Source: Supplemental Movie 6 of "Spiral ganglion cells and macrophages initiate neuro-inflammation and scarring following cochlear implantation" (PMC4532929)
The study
The authors model the trauma of cochlear implant surgery by pushing a monofilament into cochleae of 3-4 day old rat pups (electrode insertion trauma, EIT). They culture explants of organ of Corti with lateral wall and add monocyte-enriched leukocytes isolated from the pups' spleens.

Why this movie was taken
It is one of three conditions (undamaged control, EIT, EIT plus dexamethasone). This is the EIT plus dexamethasone group (20 µg/ml, a synthetic steroid), shown as raw images without tracking overlays. Leukocytes were labelled with QTracker 655, presumably the red signal; the grey image appears to be transmitted light, in which the cochlear explant tissue should be visible. Single panel, confocal upright microscope, 20x lens, one image every 15 s for 20 min (80 frames). No clock or scale bar is visible in the frames supplied; the analysis quadrants of 320 x 320 µm suggest a field about 640 µm wide.

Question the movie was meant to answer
How do leukocytes move, and how do they interact with each other and with the tissue, when the injured explant has been treated with dexamethasone?

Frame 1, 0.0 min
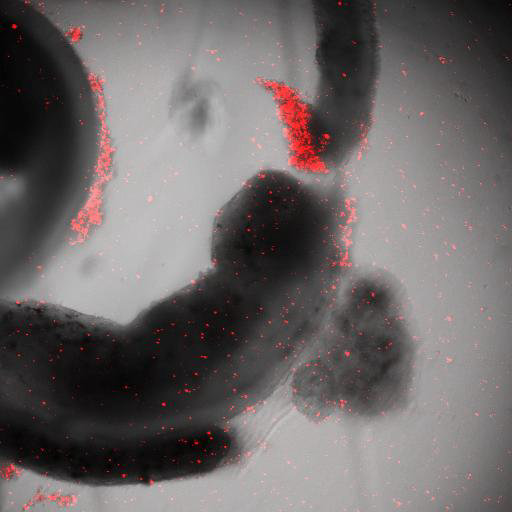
The explant is a piece of neonatal rat cochlea, organ of Corti with lateral wall, injured by a monofilament, treated with dexamethasone and seeded with spleen leukocytes enriched for monocytes. In other injured tissues, stressed cells release danger signals, cytokines and chemokines such as CCL2. Monocytes respond by polarising, crawling toward the source, adhering through integrins and clustering with one another. Dexamethasone, acting through the glucocorticoid receptor, generally represses NF-κB-driven chemokine and adhesion-molecule genes, so the experiment asks whether it changes leukocyte movement and contacts with the tissue and with each other.

The thick, curved explant pieces block transmitted light, with thin, fibrous tissue bridging some of them. The QTracker-labelled leukocytes are already unevenly distributed: many lie singly or in small groups over the tissue and in the open medium, while others are packed into a dense mass beside the end of the upper strip and a long band along the convex margin of the left-hand piece. Smaller groups line other edges. Steroid treatment has therefore not left the cells wholly dispersed. These clusters could reflect adhesion and recruitment before filming, or cells simply settling and lodging against edges when added. One frame cannot separate these or show motility, and some of the finest specks may be label debris rather than cells.

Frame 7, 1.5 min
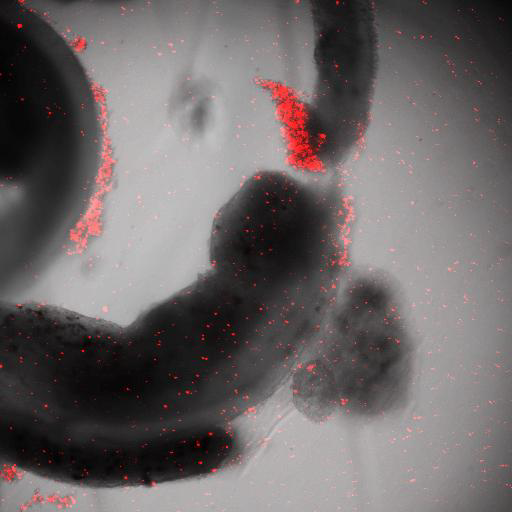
The leukocytes behave as two populations, one held at the tissue and one loose in the medium. Cells in the dense mass and the marginal bands keep their arrangement, with no clear net joining or leaving. The long band on the left-hand piece shifts about 13 µm, but that piece and the small cluster above the band shift with it, so the explant is carrying its cells rather than the cells migrating. The slide is already slowing, from about 13 to 8 µm/min, as a freshly disturbed piece of tissue would when it settles. Moving together supports adhesion or firm lodging, without showing that integrins are responsible. Many cells over the lower strip also stay almost in place.

Cells in the open medium change position between frames. One clump moves away from the lower strip at very roughly 25 µm/min, opposite to the left piece's shift, then can no longer be followed. Human monocytes in a chemotactic gradient average only about 4 µm/min (PMC4848558), so convection is probably carrying these unattached cells. Directed chemotaxis is not evident, and the clusters alone cannot reveal a dexamethasone effect.

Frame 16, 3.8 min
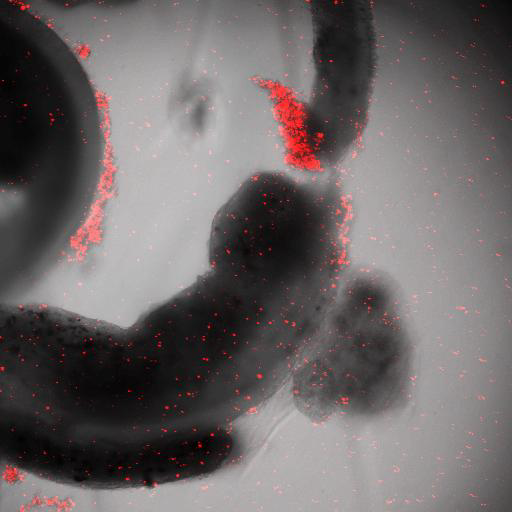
The injured explant still holds its leukocytes, and it now appears to be catching a few new ones from the medium. From about 1.8 min a bright clump slides from the small lobe of the outlying piece onto the outer part of the lower strip, at first near 30 µm/min, then slowing to below 20. A smaller group slides along the lower strip's outer edge and slows in the same way. The early speed is far above crawling, so flow probably brings them; the braking suggests that they sink into slower fluid beside the tissue and touch it, with adhesion or simple lodging as the next step.

The attached cells still move mainly as passengers. The left-hand piece slides another 10 µm or so toward the lower strip, taking along its marginal band, the small cluster above it and the single cells over its surface. At 4–5 µm/min, the slide matches monocyte crawling (about 4 µm/min, PMC4848558), so cell tracks on this piece need the tissue's motion subtracted.

Beside the upper strip, the dense mass shifts only a few micrometres without visibly growing or shedding cells. Many single cells over the lower strip, which barely moves, also hold position, suggesting little net crawling. Most leukocytes in the open medium pass without building up on the clusters. Dexamethasone could be limiting recruitment, but so could the short interval or a lack of attractant.

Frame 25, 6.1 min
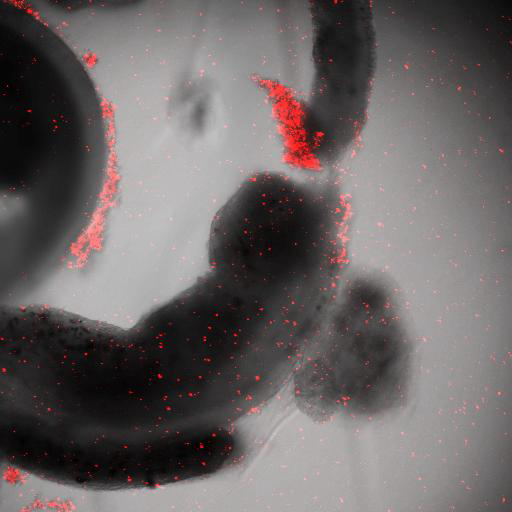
The clump that slid onto the lower strip has now stopped there, which is the clearest capture of a loose group so far. It halts by about 4.3 min and then stays within a micrometre or two of the same spot; the smaller group at the strip's outer edge also holds. Firm adhesion would explain this, but cells sunk into a sheltered patch of tissue would look the same.

The other attached leukocytes remain passengers, and the left-hand piece turns by about two degrees as it slides. The small cluster and upper end of the band move about 12–14 µm toward the lower strip, while the band's lower tip moves less sideways, as expected of a pivot. The movement is uneven: near 5 µm/min until about 5.3 min, then about 9 µm/min. A piece that settles, sticks and slips, or feels changing fluid drag, would do this; the force is unseen. A tight group of cells over its surface keeps its spacing throughout, so these neighbours show little crawling relative to one another.

Beside the upper strip, the dense mass keeps its tapered outline and stays nearly in place, with no clear recruitment or dispersal. Leukocytes in the medium keep changing position without accumulating on either cluster. Capture therefore occurs in the presence of dexamethasone, but seems rare; stable contacts, suppressed motility and passive lodging all remain possible.

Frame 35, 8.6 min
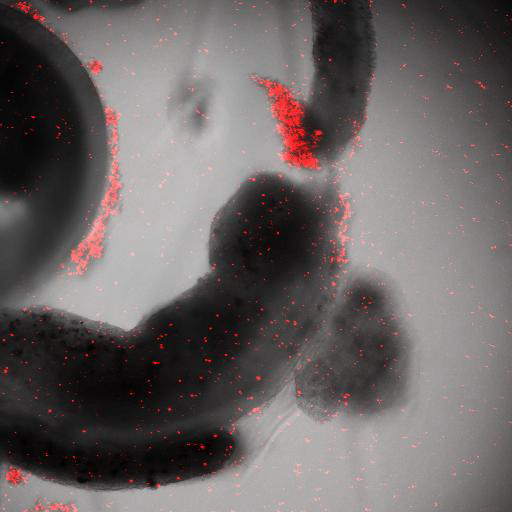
The explant's slide runs on at about 7 µm/min and then slows, and its attached leukocytes slow with it, which is what passengers rather than crawling cells should do. The left-hand piece again carries its small cluster, marginal band and surface cells toward the lower strip by roughly 9–12 µm, but most of this shift is over by about 7.3 min. Deceleration fits tissue settling or relaxing toward a new resting position, though fluid drag could also have weakened.

More labelled cells become visible over the dark centre of this piece. They brighten in place over minutes instead of drifting in, so they are probably cells already there that come into focus as the tissue settles, not new recruits.

The band keeps its outline, and the dense mass beside the upper strip neither visibly spreads nor gains cells. Most cells over the lower strip hold position; an occasional one drifts across it or is replaced, but cannot be followed well enough to call it migration.

Leukocytes in the medium still turn over without building up on either cluster. Some now look drawn out sideways, which probably reflects movement during the scan rather than polarisation. The cause of this retention, steroid or otherwise, remains open.

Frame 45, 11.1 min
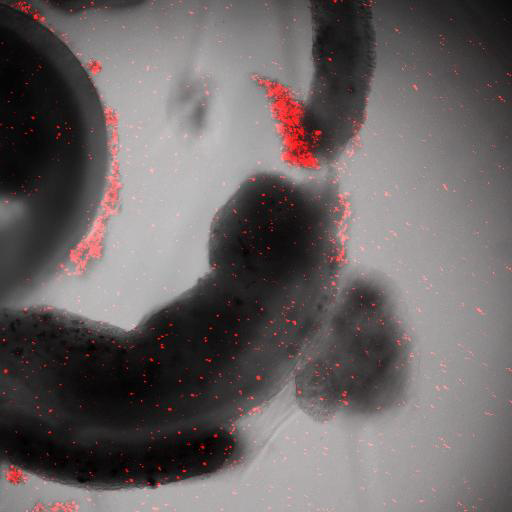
The left-hand explant piece has come to rest, and its leukocytes have stopped with it. Its marginal band, small cluster and surface cells now shift by no more than a micrometre or two, supporting the view that their earlier movement was tissue sliding and that they have little motility of their own.

The loose leukocytes are still travelling. Two small groups beside the outlying piece each drift toward it at very roughly 100 µm/min, one after the other on similar paths, and slow as they reach it. That is about 25 times the roughly 4 µm/min of chemotaxing monocytes (PMC4848558), so a current must carry them; it looks like homing but need not involve any attractant. Other cells on this outer side of the explant stream the same way, faster than the loose clump seen earlier in the gap beside the left-hand piece.

Reaching the outlying piece does not mean adhering. A group over its upper part is gone within about half a minute, while a small cluster at its lower margin persists. The dense mass does not visibly grow. Brief encounters may be too short for firm adhesion, with or without dexamethasone.

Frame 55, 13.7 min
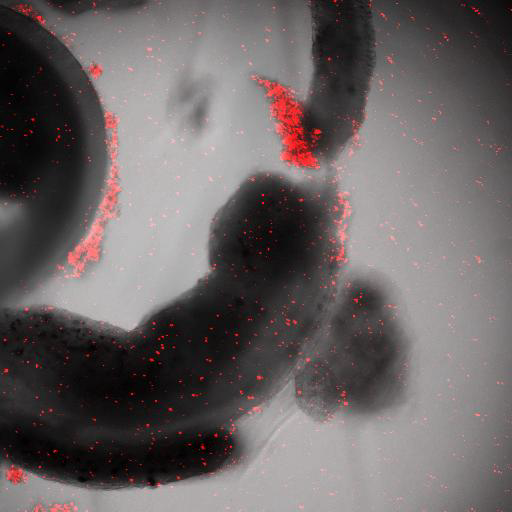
The loose leukocytes still reach the tissue as cargo in a current, but one small group slows as it passes over it. The group comes onto the upper part of the outlying piece at close to 60 µm/min and, from about 12.9 min, crosses it at roughly 35 µm/min, toward the lower strip. That is slower than the stream in the open medium, yet still far faster than monocyte crawling. Slower fluid near the tissue could explain this; weak, transient adhesion is a less certain alternative. The group has not stopped, so capture is not shown. Other cells at this piece's outer margin are gone by the end, while the cluster at its lower margin stays.

The left-hand piece turns slightly again, carrying its small cluster and marginal band by about 2–4 µm. The dense mass and the band beside the lower strip neither visibly gain nor lose cells, so supply by flow is not enlarging these clusters. Whether dexamethasone limits adhesion remains open.

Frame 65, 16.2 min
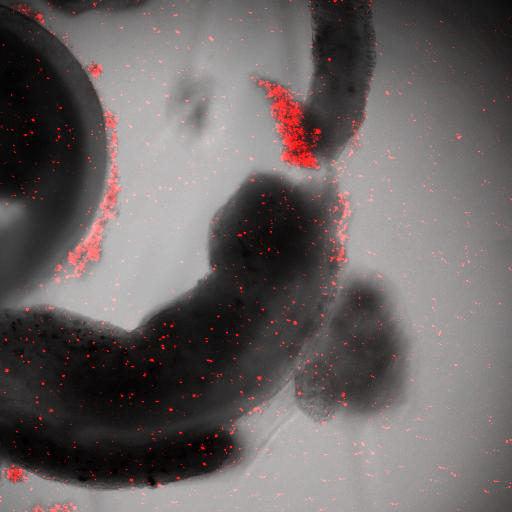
The outlying explant piece does not keep the small group of loose leukocytes that was crossing it. Within about half a minute the group leaves the upper part at roughly 55 µm/min and reaches the outer margin of the lower strip, where it can no longer be told from the cells already there. Other cells then pass over the same spot one after another, and one fainter cell stays there until about 15 min, so the place looks occupied although the group has gone. This is transport past the tissue with at most a touch. The cluster at the piece's lower margin keeps its position, so held and passing cells coexist within about 150 µm.

More loose leukocytes appear in the medium below this piece late in the interval, yet the dense mass and the band beside the lower strip do not visibly grow. A few cells near the lower tip of the left-hand band stand out more clearly, but they brighten gradually where they already lay faintly, so they are probably coming into focus rather than arriving. That piece has nearly stopped, and its surface cells keep their spacing, as do many over the lower strip. Retention without obvious crawling therefore continues, with dexamethasone's role unresolved.

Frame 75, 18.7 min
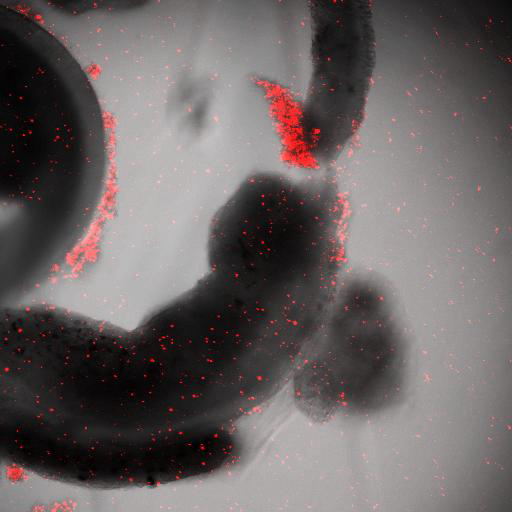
The explant still retains the leukocytes it already holds, while those in the medium keep passing without accumulating on the clusters. The left-hand piece creeps: its marginal band moves about 2–3 µm away from the upper strip and its small cluster under 2 µm, and about a micrometre of this is shared by the other pieces. The few cells near the band's lower tip ride along, so they are attached or lodged there rather than drifting past.

Over the lower strip, one cell slides about 27 µm toward the concave edge, slowing from about 17 to 8 µm/min. Other loose cells drift over the strip toward the same side more quickly, so this one is probably being carried slowly, perhaps with weak contact, rather than crawling; the movie cannot separate rolling from drift. Many of its neighbours hold position.

Around the outlying piece, loose leukocytes appear at the outer margin and over the upper part, but none of these groups clearly settles. Cells in the medium below it become sparser after about 17.5 min, consistent with uneven delivery by the current. The cluster at its lower margin persists.

The dense mass neither visibly grows nor disperses; its free tip moves only about 1 µm. With dexamethasone present, contact is stable for some cells and fleeting for others, but this movie cannot attribute that to the steroid.

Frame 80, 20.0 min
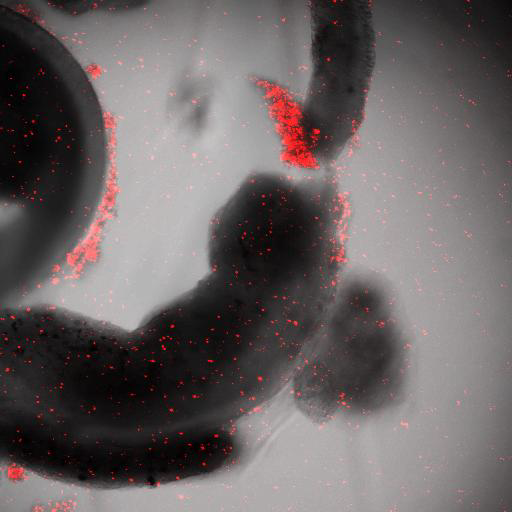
The explant ends the recording with its attached leukocytes in place while loose ones pass through the medium. The left-hand piece is now still to within about a micrometre, and its marginal band, small cluster and surface cells are still with it. With no tissue movement to subtract, this is the cleanest view of their own motility, and it shows almost no net crawling, although a little over a minute would miss slow movement. The clump that stopped on the lower strip near 4 min is also still there, so capture can last at least a quarter of an hour in the presence of dexamethasone.

Beside the upper strip and along the lower strip, the dense mass and narrow band keep their outlines, while the loose cells next to them are rearranged every 15 s, too much to follow individually. This fits flow or cells leaving focus better than crawling. The cells are therefore not short of passing neighbours, yet neither cluster gains visibly in this last stretch. Dexamethasone may weaken adhesion or chemokine signals, but passive lodging and poor cell health remain possible, and only replicated comparison with the control and untreated-EIT groups could decide.

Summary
Injured cochlear tissue can recruit monocytes through danger signals, chemokines and integrin adhesion, and glucocorticoids generally repress this inflammatory programme. Here, the dexamethasone-treated explant already carried a dense leukocyte mass beside the upper strip, a long band on the left-hand piece and scattered single cells at 0 min. The left-hand piece slid and turned, carrying its attached cells: its small cluster moved about 24 µm by 3.8 min, another 24 µm by 11.1 min, unevenly and mostly before 8 min, then only a few micrometres by 20.0 min. Tissue and cells sped up and slowed together, which shows passive transport. Over the nearly still lower strip, most bright cells at 3.8 min (21 of 26) had a counterpart within about 5 µm at 20.0 min once the tissue's own drift is subtracted; persistent crawling at about 4 µm/min (PMC4848558) would have carried them some 65 µm. The dense mass kept its outline. Loose leukocytes streamed through the medium at roughly 60–120 µm/min on the outer side of the explant and more slowly, near 25 µm/min, over the lower strip, in a steady current. Most passed: one group crossed the outlying piece and had left it by about 14.2 min. A few were caught: a bright clump slid onto the lower strip from 1.8 min, braked from about 30 µm/min, stopped by 4.3 min and stayed to the end.

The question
The movie answers partly. Leukocytes show two modes: attached or lodged cells ride with the tissue and barely crawl, while loose cells drift with the medium. Compare 0.0, 3.8 and 11.1 min for carriage, and 3.8 with 20.0 min for stationary cells over the lower strip. Passage from one mode to the other is seen rarely, best in the clump that arrests on the lower strip and in a smaller group that stops at the strip's outer edge at about the same time. Contacts in the existing clusters last, those at the outlying piece are mostly brief, and the clusters neither clearly grow nor disperse. The paper's control and untreated-EIT movies also begin with dense leukocyte masses. Labelled cells cover about 3% of this field, 6% of the control field and 9–12% of the untreated-EIT field. That is the direction expected if the steroid limits accumulation, but each is one field with clusters formed before filming, so this movie cannot show that dexamethasone is the cause.

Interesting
1. Leukocytes occupy some margins densely, including one side of the upper strip's end, but leave much of the lower strip's concave edge nearly bare. This could mark injured or adhesive surfaces, or places where cells settled. The pattern is clear, its cause uncertain. Film from cell addition with inert beads, block integrins, and stain for ICAM-1, VCAM-1 and CCL2.

2. More labelled cells become visible over the left-hand piece throughout the movie, despite little crawling there. They brighten in place over minutes, as do a few cells near the band's lower tip, while that piece sharpens and the outlying piece blurs. Focus change is therefore likelier than landing, though some landing is not excluded. Z-stacks with a tissue surface marker would decide.

3. Flow brings cells to the tissue, yet only a few stop. The clump that arrests on the lower strip brakes over about two minutes before holding, whereas groups over the outlying piece pass on. Local differences in adhesion are possible; sinking into slow or sheltered fluid is equally plausible. Test with controlled flow, beads, a viability dye and integrin-activating manganese, with and without dexamethasone.

